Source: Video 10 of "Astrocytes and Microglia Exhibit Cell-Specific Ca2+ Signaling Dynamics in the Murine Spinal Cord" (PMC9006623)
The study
The authors use two-photon microscopy to record spontaneous calcium signals in astrocytes and microglia of the adult mouse spinal cord, in acute slices and in living mice with a window implanted over the cord after laminectomy, and analyse them with automatic event-detection software.

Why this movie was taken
It is the example of microglia in dorsal white matter in vivo, 7 days (d7) after surgery; the label in the frames says so. Other movies show astrocytes, slices and earlier days. The mouse (CX3CR1-CreERT2 x Rosa26-GCaMP3, tamoxifen-induced) expresses the calcium sensor GCaMP3 in the cytosol of microglia and is lightly anaesthetised with isoflurane. No stimulus is described. Single panel, one channel in false colour; the scale is not explained but appears to run from dark blue (dim) through green and yellow to white (bright). Brighter means more GCaMP3 fluorescence, which rises with calcium; resting fluorescence also outlines cells. Printed clock 00:00 to 04:37 min, 125 frames, about 2.2 s apart if evenly spaced. Scale bar 20 µm.

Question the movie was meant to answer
Does fluorescence in these microglia change over the recording, and if so where, when and over what extent?

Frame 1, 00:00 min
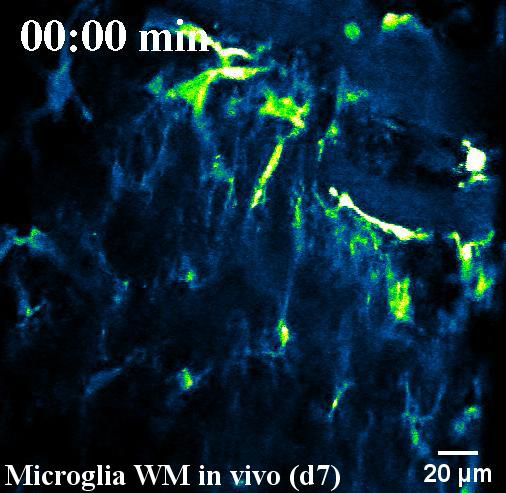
Microglia, the resident immune cells of the spinal cord, are spread here among the myelinated axons of the dorsal white matter. Many of their fine processes run in parallel, which probably reflects the axon bundles they are squeezed between. In other work, microglia survey tissue with motile processes and raise cytosolic calcium when receptors such as purinergic P2Y receptors release it from the endoplasmic reticulum, or when channels admit it from outside. At rest such signals are usually sparse, and injury or inflammation makes them more frequent. GCaMP3 in the cytosol will report any spontaneous rises, one week after a laminectomy that may still leave the cells reactive.

The cells start out very unequal. A few elongated or compact ones are near the top of the scale, notably a slender cell along the edge of a smooth, dim region that may be a blood vessel, while several branched cells with visible somata and the parallel processes are barely above background. The brightest could hold high calcium, but more sensor or a thicker cell body in focus would look the same. Those along the possible vessel could also be perivascular macrophages, which express CX3CR1 too. Only change over time will separate calcium activity from resting fluorescence.

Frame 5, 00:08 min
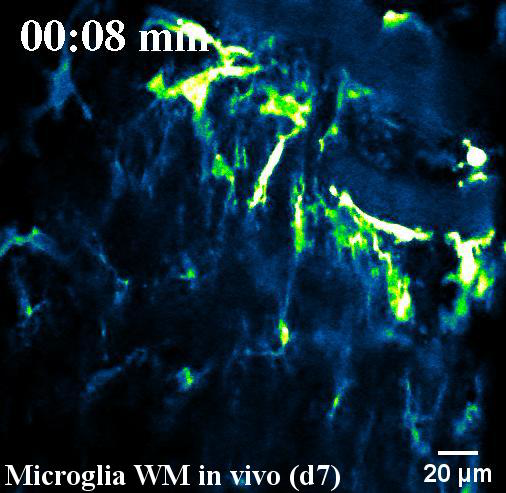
Microglia in the half of the field near the possible vessel raise GCaMP3 signal one after another, probably as their cytosolic calcium climbs. The cell with the triangular soma leads: it is already bright at 00:00 and gains half of its further rise within about 2 s. The rod-shaped cell follows along its whole length, as do the short, straight cell and, beyond the end of the slender cell, one that brightens in its trunk first, then in its side branches. These reach half of their rise at about 4 to 5 s. The branched cells under the vessel edge are still climbing at 00:08, and a small cell below the triangular one is only starting. Staggered onsets a few seconds apart suit a diffusible cue such as ATP reaching each cell in turn and triggering store release with some calcium entry.

The cells keep their outlines as they brighten, and the signal in the vessel region stays constant, so a focal shift explains this poorly. Most branched cells farther away stay dim, which argues against a uniform rise in detection. Part of the slender cell is at the top of the scale, so its further rise is partly hidden. A small round body inside the smooth region disappears within 2 s; it may be a passing blood cell or something leaving focus.

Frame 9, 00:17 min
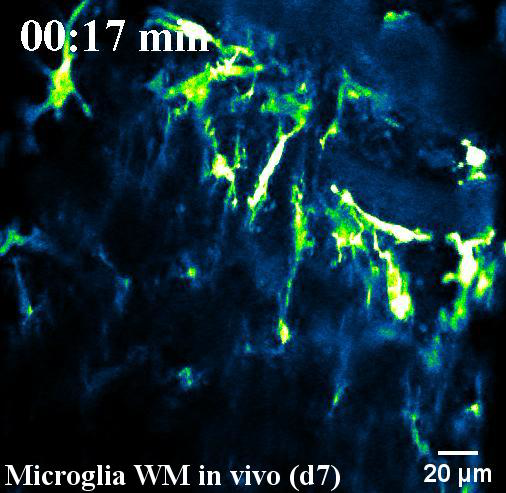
A branched microglion away from the possible vessel, dim until now, joins the calcium rise. GCaMP3 barely changes until 00:11, then rises at 00:13 in the process leading away from the soma and at the soma's near end. By 00:15 it fills the soma, and the opposite process brightens toward its tip. This order suggests that the signal starts in or near one process and spreads inward, probably by calcium-induced release from the endoplasmic reticulum through IP3 receptors. The cell keeps its outline while brightening about threefold, so a focal shift is an unlikely cause.

This cell is not alone. The small cell below the triangular one more than doubles between 00:06 and 00:11, and a dim body on the other side of the field, beyond the cells under the vessel edge, begins to rise at about 00:15. Meanwhile the triangular cell, the earliest to rise, already dims, first at its far tip. Later onsets in cells farther from the vessel, and early recovery near it, are what a slowly travelling cue would produce. Some fine processes near the triangular cell also sharpen or appear, so a slight focal shift may add to its dimming. Cells still farther away remain dim.

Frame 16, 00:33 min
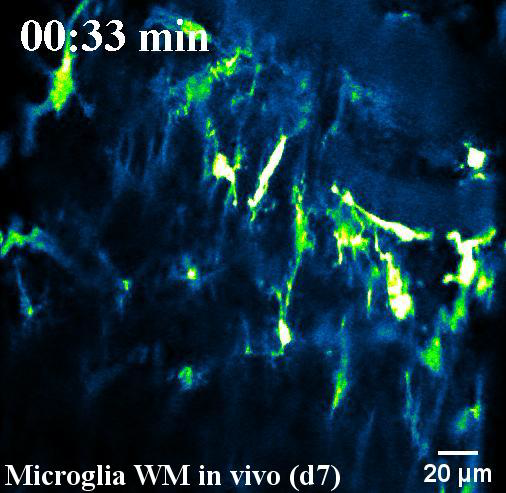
The calcium rise reaches the far half of the field, cell by cell. The soma joined by a long process to the straight cell passes the middle of its rise at about 00:21, the spindle-shaped cell at about 00:26 and a small branched soma at about 00:29. The body across the field that began rising at about 00:15 has more than doubled. Each brightens about 1.7- to 2.4-fold. Together with the earlier cells, onsets get later with distance from the vessel side, equivalent to a front moving at about 3 to 4 µm/s. In cortex, synchronized microglial calcium transients that cross the field have been recorded after inflammatory priming or disinhibition, and purinergic block reduces microglial transients [PMC4424843]. A similar ATP-driven wave is my best guess here, though nothing in the movie reports ATP.

The branched microglion that fired at 00:13 holds its signal up, about 18 s after it filled. Such a plateau probably needs continued release or entry, for example through store-operated channels. The earliest cells are recovering: the patchy network at one end of the rod-shaped cell fades mostly by 00:26 and the triangular cell dims gradually, as pumps clearing calcium would produce. Fine processes there also lose outline, so a focal shift contributes, but a shift alone would not readily give this graded order.

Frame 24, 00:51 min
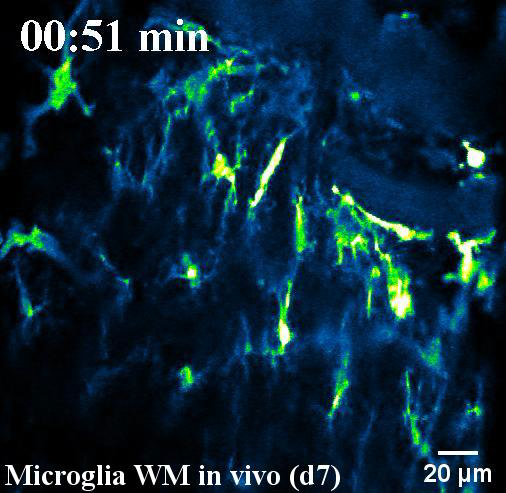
The calcium rise reaches the last distant microglia while earlier ones recover. A thin, branched process in the half of the field away from the rod-shaped cell brightens between 00:35 and 00:40, first in its far portion and then along its length, and stays up. It lies about 40 µm beyond the spindle-shaped cell, which rose some 10 s earlier and now stays bright, so its timing continues the outward sequence. The body across the field and the cell linked to it, which rose earlier, now dim by about a fifth or more, as staggered recovery would give.

The branched microglion that fired at 00:13 is only beginning to recover. Its soma still holds strong GCaMP3 signal at 00:51, about 36 s after it filled, but the process where the rise was first seen has faded and the soma has slipped down the scale, mostly in the last few seconds. So slow a decline suggests that calcium entry or continued release nearly balances the pumps.

By 00:51 the parallel processes regain sharp outlines and the very bright cell below the vessel edge resolves into strands. That looks more like refocusing than new signalling, so some of the smaller changes here, including part of the dimming, may be optical.

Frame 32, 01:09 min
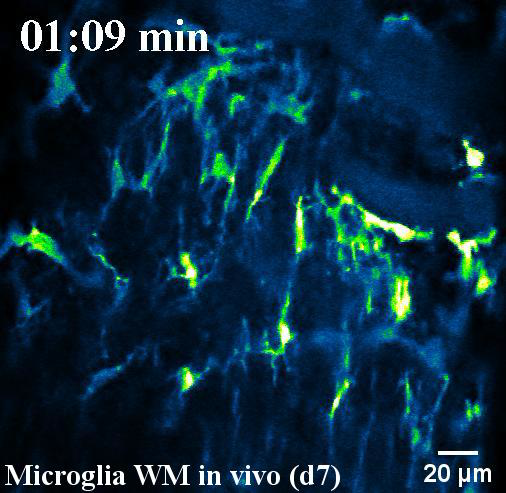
The microglia that took part in the early calcium rise are mostly recovering from 00:51 to 01:07. The branched cell that fired at 00:13 dims clearly by 01:00, then brightens again to about its 00:51 level at 01:04 as the process where its first rise appeared also brightens. So its recovery is uneven, and a brief further pulse of release or entry may have interrupted it. By 01:07 the soma is falling once more. The rod-shaped cell slides gradually off the top of the scale, which could be a slow fall in calcium, though a small drift in depth would do the same.

At 01:09 the whole population changes within about 2 s. The rod's shape changes and it dims, the straight cell brightens, and parallel processes, a small soma among them and fine branches elsewhere gain outlines they lacked. Microglial processes are known to move only micrometres per minute, so this is almost certainly tissue shifting in depth, perhaps with breathing or posture. The fired soma's sharp drop here cannot be read simply as calcium clearance, nor the filled-in soma at the field's edge as a new event. However, the triangular cell regains its outline yet stays at about half its earlier peak, so its decline was mostly a real fall in signal rather than loss of focus.

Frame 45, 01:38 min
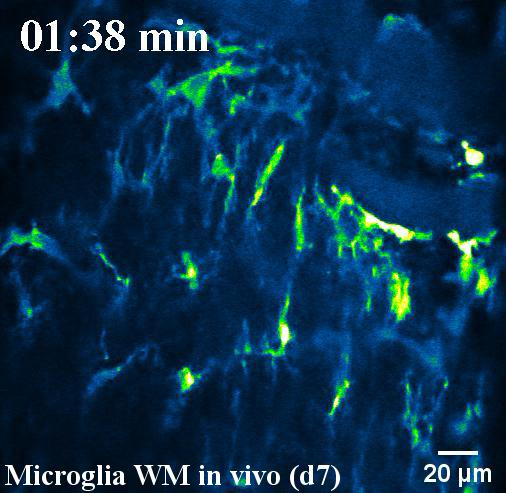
The branched microglion that fired at 00:13 brightens again. After settling near its starting level by 01:18, its soma gains about 40% between 01:27 and 01:31 without changing outline, and one side process brightens by 01:33. By 01:38 the soma has partly faded. A second, smaller calcium rise in the same cell would fit this, perhaps from refilled stores. The background also creeps up across the field over this interval, but by far less than the soma.

Elsewhere several bright cells fade over tens of seconds. The short, straight cell beside the slender vessel-edge cell, which jumped in brightness with the tissue shift at 01:09, declines steadily from 01:11 to 01:31 and then levels off. The soma at the field's edge and a small, branched soma farther from the vessel also dim gradually. Pumps clearing cytosolic calcium could produce these declines.

But fading cells also lose side branches or change outline. The patchy network near the rod-shaped cell drops by 01:13 and partly returns by 01:33, and small structures appear within the vessel region. The straight cell's peak probably came from the shift itself, and continued settling in depth may explain much of its decline.

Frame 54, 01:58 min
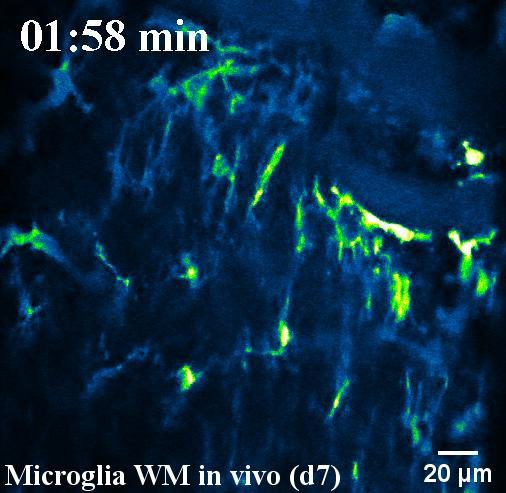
The branched microglion that fired at 00:13 shows another modest, transient rise. Its soma brightens again from 01:40 to a peak at 01:45 and is back near its earlier low level by 01:51, with a stable outline. The rise and fall take about 10 s, as brief store release followed by pumping would produce. A strand of the meshwork below the slender vessel-edge cell also flares at 01:47 to 01:49 and is gone by 01:51, too briefly to separate a fast calcium rise from movement.

Beside the upper end of the slender cell, a short branch of the neighbouring meshwork is dim until 01:47, then gains GCaMP3 signal along its length from 01:51 to 01:56 and holds it at 01:58. The thick body of the slender cell shows no matching change, although saturation could hide one. A local rise like this would fit a calcium microdomain, perhaps from store release or entry confined to a thin process. Nearby strands also sharpen, however, so a small depth shift is an alternative.

Most other microglia stay near steady brightness or fade. The spindle-shaped cell and a small branched soma fade further while losing fine branches, which suggests drift as much as calcium clearance. No wave passes between cells in this interval.

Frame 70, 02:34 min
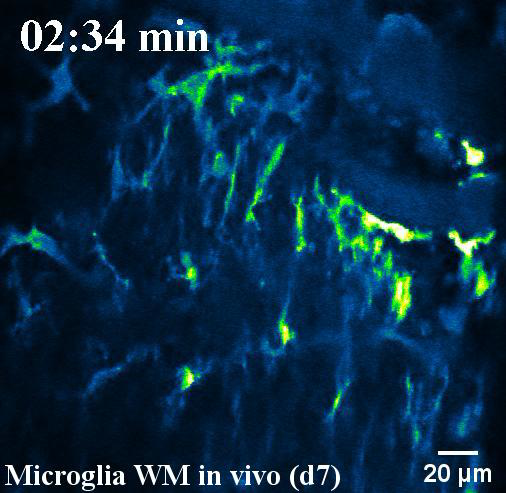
The microglia are still mostly at steady brightness, and the only candidate signals are slow changes in thin structures near the vessel edge. The short, straight cell that faded after 01:11 regains a little GCaMP3 signal, about 20%, between 02:16 and 02:27 and holds it at 02:34. A thin process beside the nearby small soma also brightens along its length from about 02:09 to 02:23, while the soma itself barely changes. A process-confined calcium rise, through local entry or store release, could look like this.

However, the rod-shaped cell meanwhile loses brightness in its tapered end, while a small foot appears beyond the tip. Fine processes elsewhere gain outline, and a small bright fragment at the field's edge disappears by 02:16. Slow depth drift probably explains most of this, including the straight cell's return. Strands of the meshwork flare at 02:05 but fade by 02:09, too briefly to count as an event.

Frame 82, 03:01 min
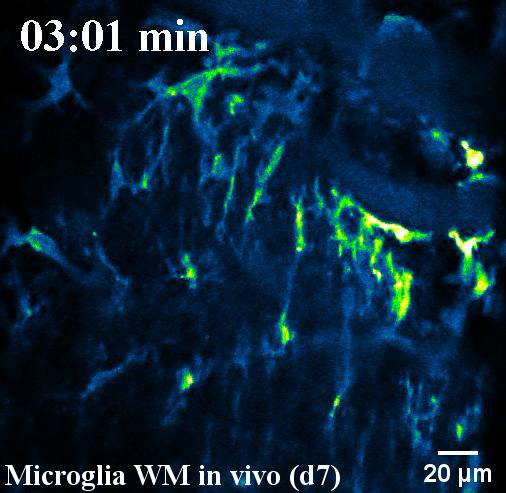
The microglia are still near steady state; the only candidate calcium signals are small and confined to parts of cells near the vessel. In the rod-shaped cell, GCaMP3 in the lower, tapered part creeps up by about a tenth to a peak near 02:47, then sags from 02:54 and drops along the cell by 03:01. Over the same period, the tip of a meshwork branch beside the slender cell brightens and falls back. Local store release or calcium entry, then pumping, could produce such subcellular rises, but they are only slightly above the flicker.

The end of both signals probably reflects a shift in depth. Between 02:56 and 03:01 the rod dims, the slender cell's saturated part narrows, the straight cell brightens, and a small branched soma farther away regains fine processes. Among the parallel processes at the far edge, one thin strand fades while a compact spot beside it, brighter since about 02:43, persists. That spot could be a local signal or a structure entering focus. No signal spreads between cells.

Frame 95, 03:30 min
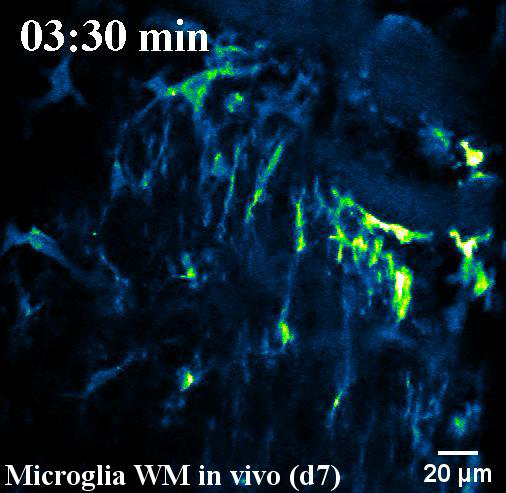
The microglia remain mostly near steady state, with one modest candidate calcium rise in the thick, strand-like part of the meshwork farthest from the slender vessel-edge cell. GCaMP3 there changes little until 03:21, then its upper part climbs toward the top of the scale by 03:25 and holds at 03:30. It rises while the background across the field falls, so a general brightening cannot explain it. Local store release or calcium entry could raise one part of a cell like this.

The straight cell also brightens, from 03:01 to a peak at about 03:14, and stays up until about 03:25. Its whole length changes together, and it began as the tissue shifted, so depth is a likelier cause than calcium. The surrounding meshwork is rearranging too: a bright branch tip flickers until 03:09 and is lost by 03:16, as a short cross-strand appears closer to the straight cell and persists.

Between 03:25 and 03:30 the background drops by about a third or more across the whole field, including the vessel region, and the straight cell and looped branches dim with it. That common drop points to a change in depth or stray light, so the dimming is not calcium recovery. The triangular soma and most distant cells show no sustained rise, and nothing spreads between cells.

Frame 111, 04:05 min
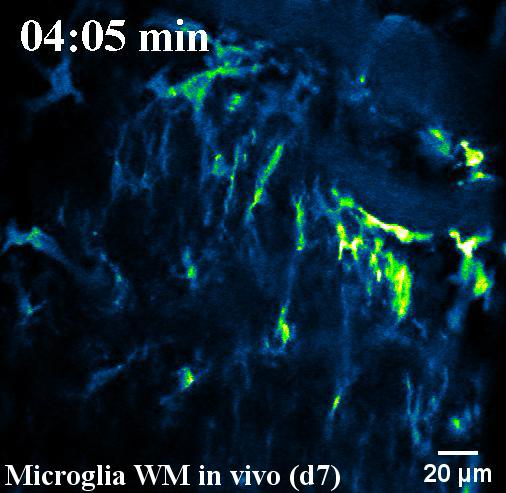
Three parts of the meshwork beside the slender vessel-edge cell brighten nearly together and give the best local calcium candidate of this interval. GCaMP3 in a forked branch climbs first, from 03:45, a compact part nearby follows within about 2 s, and the thick strand about 2 s after that. All peak between 03:50 and 03:54. The order runs from the fork toward the thick strand, so a calcium rise spreading along the processes of one cell, or a cue reaching neighbouring ones, could produce it. The slender, straight, rod-shaped and triangular cells show no matching flare, which argues against a simple change in detection.

The thick strand is back near its earlier level by about 04:00. The compact part has lost over half of its rise by 04:05, and the fork stays fairly bright, so recovery is uneven, perhaps because pumping or continued entry differs between branches. However, the fork had already fluctuated around 03:34, and it changes outline, from a cross-strand to a forked shape, so a depth shift may contribute.

The distant branched microglia show no clear rise, and the small spot at the vessel region's edge at 04:05 is too new to interpret. The flare does not spread beyond the meshwork.

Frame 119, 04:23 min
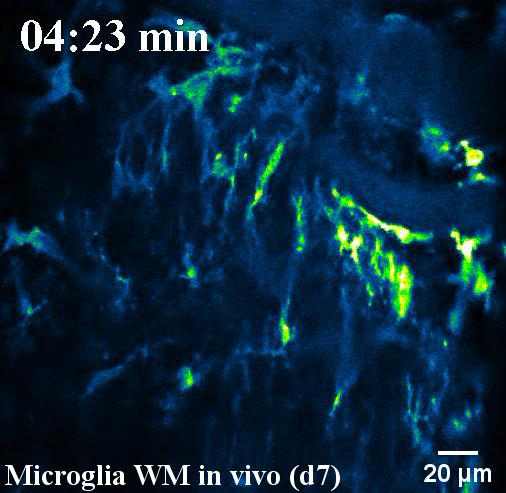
Calcium candidates are still local, in the meshwork beside the slender vessel-edge cell. The forked branch keeps its high GCaMP3 signal through 04:23, now about 36 s after its rise, so if this is calcium, entry or continued release must be nearly balancing the pumps. Between the fork and the thick strand, a middle strand is bright again from about 04:10 to 04:16 and has dimmed by 04:21. The strand next to it, adjoining the thick one, rises from 04:14, peaks at 04:19 and has lost much of that rise by 04:23. Staggered, branch-confined release followed by pumping could produce this order.

Yet the strands also separate and the fork lengthens, and the cell across the possible vessel changes from a bright core to a ring-like outline. Farther away, a compact spot breaks into fragments and a thin lateral process appears by 04:23. These changes point to continued depth drift. The small spot at the vessel region's edge faded by 04:12 and returned only weakly, so it is not a sustained event. The distant branched microglia brighten little more than the background, which is slowly rising across the field, and no signal spreads outward from the meshwork.

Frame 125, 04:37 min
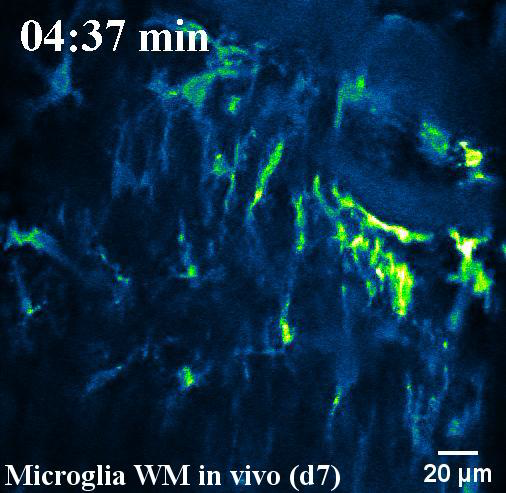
Two thin processes near the possible vessel brighten together as the recording ends, while most microglia stay near steady state. Beside the upper end of the slender cell, a dim process gains GCaMP3 signal at its tip by 04:34 and farther along its length by 04:37. About 40 µm away, a process extending from a dim body at the vessel region's edge becomes visible and brightens over the same few seconds. Local calcium entry or store release, perhaps triggered by a shared cue, could do this. However, the fine parallel processes blur at 04:37, so tissue movement is at least as likely, and no later frames show whether the signals last.

The forked branch slips down from the top of the scale, mostly after 04:25, as pumps clearing calcium would produce, though drift could too. The thick strand stays bright. Over the whole recording, the strongest calcium signal is the early one: whole cells brightened in turn across the field from 00:00 to about 00:40, and the branched microglion that rose at 00:13 showed it most cleanly and brightened again, more weakly, at 01:31 and 01:45. The later candidates are local and uncertain.

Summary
Microglia in spinal white matter extend processes among the axons. In other work, their cytosolic calcium rises through receptor-driven store release and channel entry, and falls as pumps clear it. Here, in the first 40 s, microglia brightened one after another across the field, beginning on the side of a possible vessel. The triangular cell was already rising at 00:00, the rod-shaped and nearby cells followed by about 5 s, a branched microglion far from the vessel rose at 00:13, process first and then soma, and the farthest cells rose from about 00:20 to 00:40. The earliest cells recovered first. I read this as probably a slow intercellular calcium wave. At 01:09 tissue almost certainly shifted in depth, which cut across the last recoveries. The branched microglion brightened again, more weakly, at 01:31 and 01:45. Later candidates were local, mainly a brief flare shared by branches of the meshwork at 03:50 to 03:54 and single strands afterwards, mixed with depth drift and a changing background.

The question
Yes. The main change is early and spans most of the field: most cells rose about 1.3- to 3-fold, with onsets from 2 s to about 37 s ordered by distance from the vessel side, equivalent to about 3 to 4 µm/s. No such order appears later, and at the known depth shift cells changed almost together, up in some and down in others, so drift alone is a poor explanation. Afterwards most cells settled lower, and the triangular and rod-shaped cells below even their brightness at 00:00, which suggests that the recording began with the event already under way. Slow fading of the signal could contribute. Later changes are smaller, confined to parts of cells or to one cell, and uncertain. The straight cell's steps at 01:09 and 03:01 coincide with tissue shifts and should not be counted. Pixels at the top of the scale hide some activity, and without a calcium-independent reference signal, event counts would be unreliable.

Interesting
First, the ordered early rise resembles the microglial calcium waves seen in cortex after inflammatory priming or disinhibition [PMC4424843] and after status epilepticus [PMC7402678]. One week after laminectomy, inflamed tissue releasing ATP could be the trigger. My confidence is moderate, because it happened once and smaller depth changes overlap its end. Repeated volumetric imaging with a red reference marker and an extracellular ATP sensor, with and without purinergic block, would test it.

Second, the branched microglion stayed bright for about 45 s, recovered unevenly from about 00:58, and then pulsed twice more. Sustained calcium entry with store refilling could explain this. My confidence is moderate for the later pulses, since its outline was stable and the background changed little, but the end of the first signal is obscured by the shift at 01:09. A store-operated channel blocker would test it.

Third, neighbouring meshwork branches flared within about 4 s of each other, from the fork toward the thick strand, while nearby cells did not. They may belong to one cell, or to vessel-associated microglia or perivascular macrophages sharing a cue. My confidence is low because the branches also changed outline. Sparse labelling, a vessel dye and staining for P2RY12 and CD206 would separate these.

